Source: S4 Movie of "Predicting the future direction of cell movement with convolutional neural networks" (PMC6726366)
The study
The authors manually track migrating cells in phase-contrast time-lapse images, label each cell image with one of four later movement directions, and train a neural network on single image patches. They then use visualization methods to ask which parts of a patch the network responds to.

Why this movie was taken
It overlays network output on raw images of NIH/3T3 mouse fibroblasts, untreated, on fibronectin-coated glass-based dishes (20x objective). There is one panel and no fluorescent marker. A box shows the patch used for prediction; its colour and label give the predicted direction: red, upper right; blue, upper left; green, lower left; yellow, lower right. An overlay from guided backpropagation (GBP) is meant to mark local image features that most strongly activate the network (top one feature map); the first and last frames show no obvious GBP overlay. Some frames, including the first, may have no box. Images were collected at 5-min intervals according to the Methods; the interval between movie frames is not stated. No clock or scale bar is visible.

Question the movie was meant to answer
Which direction does the network predict for a cell, which parts of the image does it respond to, and how does the cell then move?

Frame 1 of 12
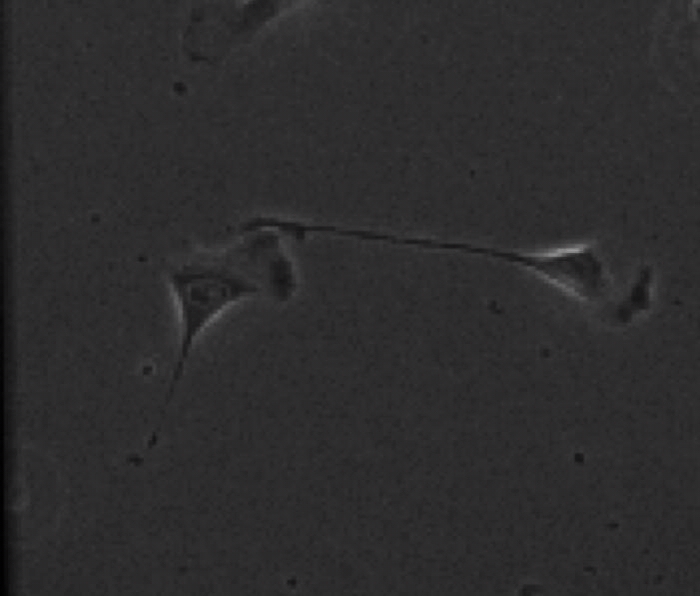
Two NIH/3T3 fibroblasts are already polarised for crawling on fibronectin, each with a broad front and a drawn-out rear. In fibroblasts generally, Rac- and Arp2/3-driven actin polymerisation pushes out a thin lamellipodium, integrins anchor it to the matrix, and RhoA-driven myosin II contraction pulls up the body and detaches the tail. Because the tail often releases last, a cell's shape records where it has been and hints at where it will go.

One cell has a triangular body, with the nucleus visible inside, and a thin tail ending in small remnants, probably adhesion sites or membrane left behind. Opposite the tail it spreads a flat, faint lamella whose dark rim is probably thickened or ruffling membrane. This front-rear axis suggests movement toward the upper right. The second cell trails a far longer process back to its neighbour's lamella, while a dark patch beyond its compact, bright-edged body is probably its own front, joined by a sheet too thin to see. Whether the process and lamella touch or merely overlap is unclear.

The experiment asks whether a network can read future direction from such shapes, and whether it relies on protrusions or tails. No prediction is shown yet, and one frame cannot establish motion.

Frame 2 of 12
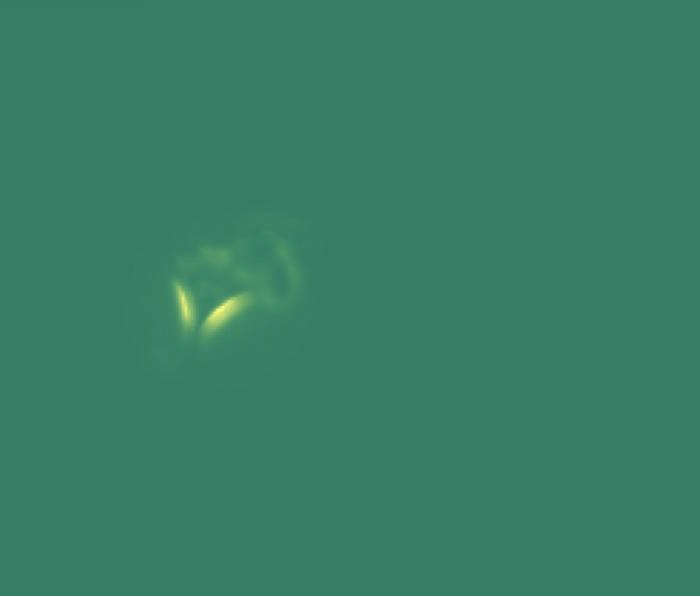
The triangular fibroblast is being read here, not moving: the GBP map has replaced the raw image, and its features fall on the edges just seen, so it describes that same moment. Its two strongest arcs lie on the concave edges of the cell body that converge on the tail. In other cultured cells, such inward-curving edges hang between adhesions, where tension in actomyosin bundles along the edge balances tension in the cortex (PMC8391736). The features that most excite the chosen feature map therefore outline the cell's rear and flank, which probably record the contractile side of its front-rear axis.

The lamella's rim and upper edge give about a fifth of the peak response or less, and the near part of the tail about a twentieth. That does not make protrusion less important to the cell: the arcs sit on the bright phase halos of thick, steep edges, whereas the lamella is thin and faint, so contrast may favour the rear. The map also falls to nothing before it reaches the tail tip or the neighbour's body, so their silence says little. No predicted direction is shown yet.

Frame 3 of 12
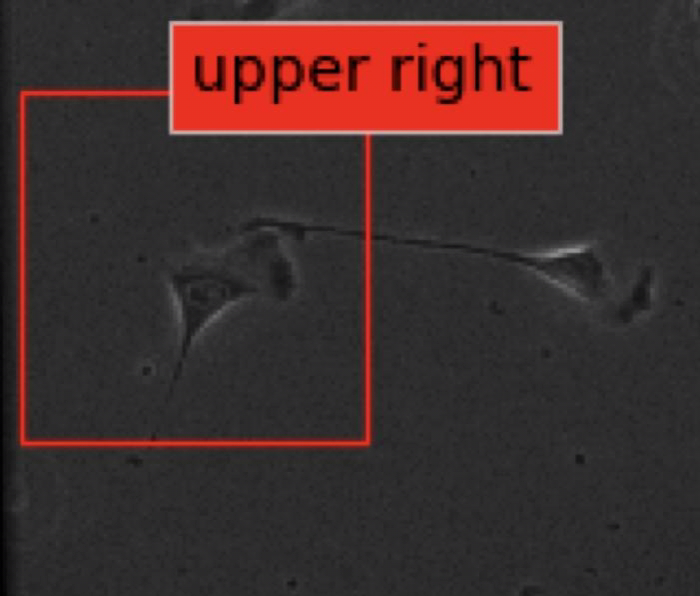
The network predicts that the triangular fibroblast will go to the upper right, which agrees with the front-rear axis read from its shape: lamella on that side, tail opposite. The cell is shown at the same moment as in the first frame, with only the label and box added, so its stillness says nothing about its motility. This is a forecast from a single shape and not yet a migration result. If the axis holds, actin-driven spreading of the lamella should carry the front forward while myosin contraction draws the body and tail after it. A tail that stays anchored could delay the body even while the front protrudes.

The patch excludes the neighbour's body but includes the far end of its long process, which gives only a very weak GBP response. The process runs along the lamella's outer edge, where contact could in principle locally suppress protrusion and turn the cell, as in contact inhibition of locomotion. No such response can be seen from one moment.

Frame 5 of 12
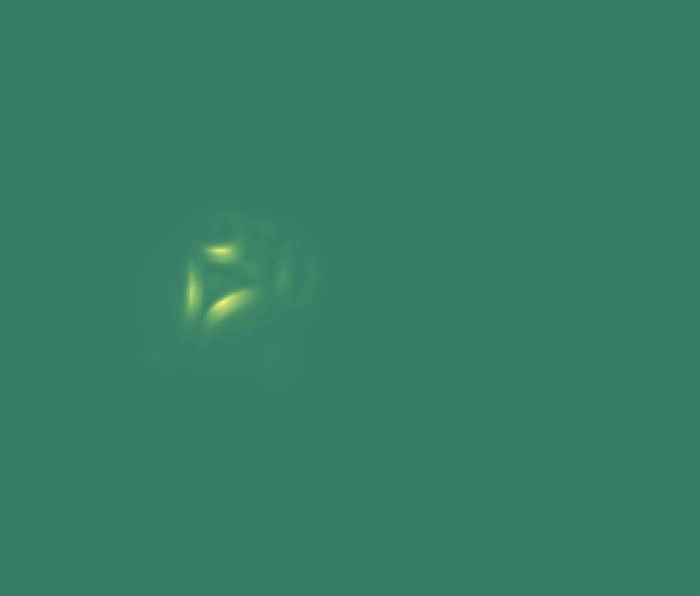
The triangular fibroblast has moved toward its front, as predicted. In the new raw image before this GBP map, its nucleus and body lie about a fifth of a body width further on, more to the right than up, while debris around it has stayed in place. The broad lamella is no longer visible. Its dark rim has advanced further to the right than the body and become a compact, haloed patch, probably a thickened or ruffling edge on a sheet too thin to see. The dark tail tip has come forward about as far as the nucleus, while the spot beyond it stayed put. This fits actin-driven protrusion with myosin II drawing up the rear and releasing the tail end.

The GBP map follows the change. Its two earlier arcs have shifted with the cell, two faint arcs bracket the new front patch, and a third strong arc marks the upper flank, where the response was about a fifth of the peak and is now over four fifths. The raw image shows why: that flank has sharpened into a bright-edged inward curve between two corners, probably as membrane was drawn in between adhesions. The feature map is therefore not responding to the rear alone. The far end of the tail lies beyond the area of any response.

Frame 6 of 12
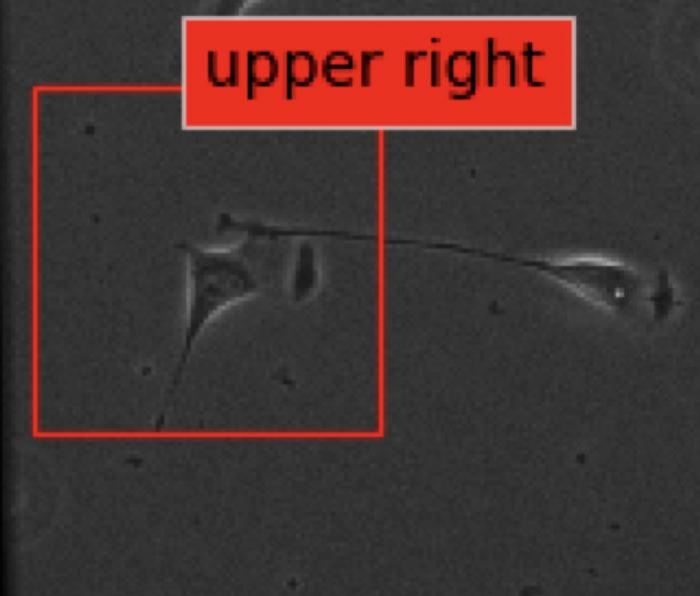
The network again predicts upper right for the triangular fibroblast, now from its new shape. The cell is shown at the same moment as in the raw image before the latest GBP map, so there is no further movement to judge. The body's three inward-curved, bright-edged sides match the three strong arcs, including the upper flank, which bows between two pointed corners as expected if myosin II pulls the cortex in between adhesions. The selected feature map is therefore responding to concave edges around the whole body, or to the strong phase halos that line them.

The front is a compact dark patch ahead of the body, bracketed by the faint GBP arcs. It is probably a thickened or ruffling rim joined to the body by a very thin sheet, as inferred for the neighbour. It lies mostly to the right, just below the neighbour's process, although the prediction remains upper right. The tail is still long, because its tip has followed the body instead of staying fixed. A pale curved edge runs from the body's upper side to the neighbour's process, so the two may be in contact, and the process may be limiting upward spreading, but phase contrast cannot settle either.

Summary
A fibroblast crawls by pushing its front out with actin, gripping fibronectin through integrins, and pulling its body and tail forward with myosin II; this is known from other work, and no molecule is labelled here. The 12 frames show only four moments, each as a raw image, a GBP map and the same image with its prediction, so real movement occurs only at frames 4, 7 and 10. In frame 1, the triangular cell was already polarised, with a lamella opposite a thin tail. By frame 4, its nucleus and body had moved about a fifth of a body width, to the right and somewhat upward. Its dark front had moved mostly rightward and become compact, the broad lamella became hard to see, and the upper flank sharpened into a concave edge, probably as contractile cortex bowed between adhesions. By frame 7, the body had moved further right and up, while the front patch had tilted and moved right and down. By frame 10, the nucleus had moved right and slightly down, and the front patch had broken into two spots. The neighbour also advanced rightward, keeping its long process. Debris moved only a few pixels, so stage drift does not explain the shifts. The interval is unknown, so no speeds can be given.

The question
Partly answered. The network predicts upper right at the first two moments (frames 3 and 6) and lower right at the last two (frames 9 and 12). The nucleus's next step agrees in all three testable cases, although the downward part of the third is small and the patch box moves only to the right. The switch to lower right came after the front had shifted downward but before the nucleus did. GBP responds most to two concave edges converging on the tail (frame 2), then to three concave edges (frame 5), then mainly to the upper and lower flanks (frame 8); by frame 11 the front reaches about two fifths of the peak. The selected feature map therefore seems to use body outline, which carries polarity information, but these edges also have strong phase halos. The weak front response depends on the method: in the companion movie (S5), the DTD relevance map of the same images gives the front and early lamella more weight, and the front is its peak at the last moment. The tail tip lies outside the area of any GBP response. GBP shows sensitivity, not what drives movement. Three agreeing steps of one cell cannot establish accuracy, and the last prediction is untested.

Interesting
1. The tail tip moves forward while a spot beyond it stays in place. The tip comes in nearly as far as the nucleus moves in the first two steps, then almost stops as the nucleus moves right and slightly down; its distance from the nucleus hardly changes. The end may release and re-grip, leaving membrane on the matrix, or a swelling may slide along a retraction fibre; the fixed spot could also be debris. Confidence: high for the movement, low for the cause. Test: paxillin and membrane markers, with or without blebbistatin.

2. The knobbed end of the neighbour's process extends steadily further back over the triangular cell while its own body moves away. The triangular cell may be pulling it, the process may be growing, or the triangular cell's own protrusion may be merging with it. Confidence: high for the change, low for the cause. Test: label the two cells differently and sever the process with a laser.

3. Both cells show a dark front separated from the body by an almost invisible zone. The triangular cell's patch moves ahead of its body and changes shape, which suggests a thickened, ruffling rim on a very thin lamella more than fixed debris. Confidence: moderate. Test: image Lifeact and a membrane dye by TIRF, or measure height by interference microscopy.

